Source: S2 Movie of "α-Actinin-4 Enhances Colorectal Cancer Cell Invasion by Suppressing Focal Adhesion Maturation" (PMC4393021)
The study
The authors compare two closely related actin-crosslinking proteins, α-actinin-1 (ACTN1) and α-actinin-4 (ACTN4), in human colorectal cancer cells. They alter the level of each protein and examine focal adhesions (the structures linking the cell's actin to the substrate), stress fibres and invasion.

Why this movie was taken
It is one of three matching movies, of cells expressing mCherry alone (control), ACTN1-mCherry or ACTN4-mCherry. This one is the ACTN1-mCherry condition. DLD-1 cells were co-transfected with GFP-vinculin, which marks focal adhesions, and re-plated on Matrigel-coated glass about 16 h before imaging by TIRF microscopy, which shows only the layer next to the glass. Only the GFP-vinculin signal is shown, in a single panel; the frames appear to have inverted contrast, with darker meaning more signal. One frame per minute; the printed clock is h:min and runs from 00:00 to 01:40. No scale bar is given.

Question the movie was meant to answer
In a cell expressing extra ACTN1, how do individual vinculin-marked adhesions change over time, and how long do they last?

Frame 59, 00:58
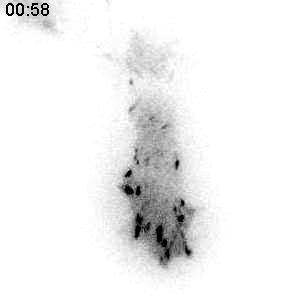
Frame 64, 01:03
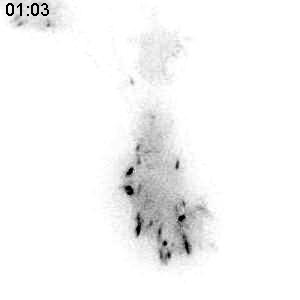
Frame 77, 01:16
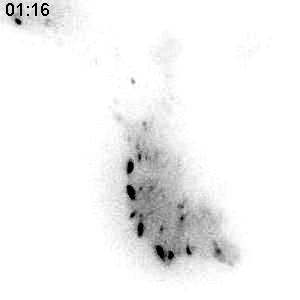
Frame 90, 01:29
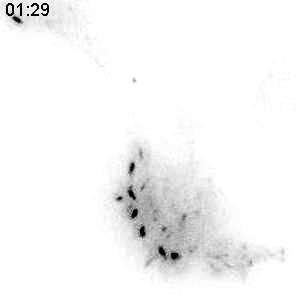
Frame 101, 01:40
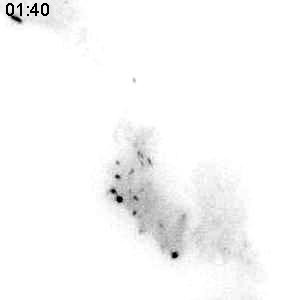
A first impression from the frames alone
Adhesion loss appears to sweep along the flank from rear to old tip, in order of position rather than age. Seen: the rearmost bulge plaque thins at 01:29, is in pieces at 01:31 and is gone by about 01:33-01:34. The second bulge plaque is a chain at 01:31, a spot at 01:34 and gone by about 01:36. The next two plaques are still dense at 01:34 but are spots by 01:37. The inner old-tip plaque shrinks by 01:37, and only the most forward plaque is dense at 01:40. The third plaque appeared only around 01:14 and is lost at about the same time as older neighbours, so age alone does not set the order. Inference: release may spread between adhesions, by load transfer along a shared peripheral bundle or by a moving disassembly signal. Pooled lifetimes would then treat coupled events as independent. A rear-to-front retraction of the edge could give the same order.

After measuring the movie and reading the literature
Rear adhesions lost first, but not in sequence
On one withdrawing flank of one cancer cell, the two rear anchoring spots faded together and the next three followed some three to five minutes later, but not in order of position as a travelling release would predict.

First, what counts against any strong claim. This is one row of six plaques in one cell, with vinculin only, so no cause can be tested. Strict rear-to-front order was not found on the one comparable row elsewhere, the ACTN4 left flank (half-loss frames 97, 64, 85, 84). On this movie's own earlier flank the rearmost plaque (36) outlived the next (12, 13, 17/18). The control has no comparable flank row; its tip row was partly ordered from one seed and not from another. Across this movie's tracks, near pairs are not lost closer in time than far ones (13.4 vs 12.9 min).

What is seen: from about minute 88 the rear plaques on the left flank fade first. Numbering from rear to tip, tracked half-losses are 90.3, 91.1, 95.8, 96.1 and 94.6, and P6 survives. Over six measures P1 and P2 differ by at most 1.2 min, the next loss follows 3.3-5.5 min later, and P5 precedes P4 in six of six and P3 in five of six, although it lies further forward. Two batches fit better than a moving front in six of six, but that split was made after the fact, and in two of six measures P3-P5 spread over 3.7-5.0 min. The first reader's point on age holds for this row: age correlates weakly (0.06-0.26) and position more strongly (0.77-0.94), but initial size does nearly as well.

A new plaque, P0, missed by the first reader, appears outside P2 at clock 88, the same minute that P1 and P2 begin to fall. It does not lead.

I tested whether edge retraction drives the loss. It does not fit: the edge never retreats at P2, retreats about three minutes late at P5, and at P1, P3 and P4 comes too close to loss to order or depends on the threshold. So loss goes with withdrawal of the flank, and in one plaque clearly precedes it. Late dimming and clipped cores limit the timing, but survival of P0 and P6 excludes focus or bleaching as the whole cause.

The best reading is ordinary disassembly of adhesions on a flank being given up, rear part first. Spreading release is not supported. The paper's one figure of this experiment pools single-adhesion times and does not treat order. Loss of adhesions as the cell rear approaches is published along single stress fibres and stated for retracting tails. What remains is grouped loss in a single row, too little to call new.

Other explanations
1. Spreading release by load transfer or a moving signal (about 10%). For: P1/P2 before P3-P5; age a poor predictor in this row; P6 rises to about 1.4 of baseline as P5 fades. Against: P1=P2 in time; P5 before P4 in 6 of 6 measures and before P3 in 5 of 6; no such order on the ACTN4 flank; over this movie's tracks, near co-alive pairs are no more synchronous than far ones (13.4 vs 12.9 min; rho -0.05, p 0.52).
2. Handover to new anchor P0, then straightening between P0 and P6 (about 10%). For: P0 grows as P1+P2 fall; P3 lies on the P0-P6 line (0.3 px) and P4, P5 about 7 px outside it. Against: P0 does not lead the fall; P1 and P2 lie on the inner side of that line, so straightening cannot explain them; one event; P0 may only mark a new protrusion.
3. Retraction of the edge as the cause in the same order (about 5%). Against: a check, failing at P2 and P5.
4. Age or size (under 5%). Age rho 0.06-0.26 in this row. Size is not excluded (-0.66 to -0.83) and is confounded with position. Over all tracks loss follows birth (rho 0.90-0.91), partly built in.
5. Focus, scaling or bleaching as whole cause (under 5%). For: late haze drop. Against: P0 and P6 persist.

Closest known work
PMC8610420 (passages opened), nearest: several adhesions along one stress fibre in Drosophila follicle cells; stationary ones disassemble as the cell rear approaches, and some fibres collapse from the rear. Same: nearness to the rear sets when an adhesion goes. Differs: actomyosin imaged, tissue, loss near the back as the cell advances over fixed adhesions.
PMC3136503 (passages opened): tracks fibroblast adhesions by TIRF and maps birth and death against edge distance; states that longer-lived adhesions are dismantled in the retracting tail. Differs: no order between neighbours in the passages read.
PMC3312244 (passages opened): review; stress-fibre contraction retracts the trailing edge.
PMC8391736 (abstract only): actin arcs between adhesion sites.
Left as new: only that, in one row, the loss was grouped and not in single file, which is too little to claim.

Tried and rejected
- Edge retraction leading loss: tested at six thresholds and not supported; my earlier reading from one threshold was too strong.
- Arc kymograph: no clear diagonal front; fixed path misses the centres of P5 and P6.
- Threshold-40 tracking merged P5 and P6 and is discarded for P6.
- Haze-normalised aperture puts P3 at 99.9, P4 not lost by 101 and P5 at 96.0: against a tight second batch and against strict order.
- Hand-placed coordinates for other rows were wrong (named rows) and were replaced by blob tracks.
- Neighbour synchrony: none in main or control; in ACTN4 at one of two thresholds only (rho 0.23, p 0.006; 0.005, p 0.95), with p optimistic because pairs share tracks.
- Position given birth: partial rho 0.02-0.08 in this movie, against a position rule; 0.32-0.52 in the others.
- Control rows: tracks sometimes switch between neighbours, so order there is weak evidence either way.
- The other-cell control patch held no signal. Frame differences overflowed. Neither is used.

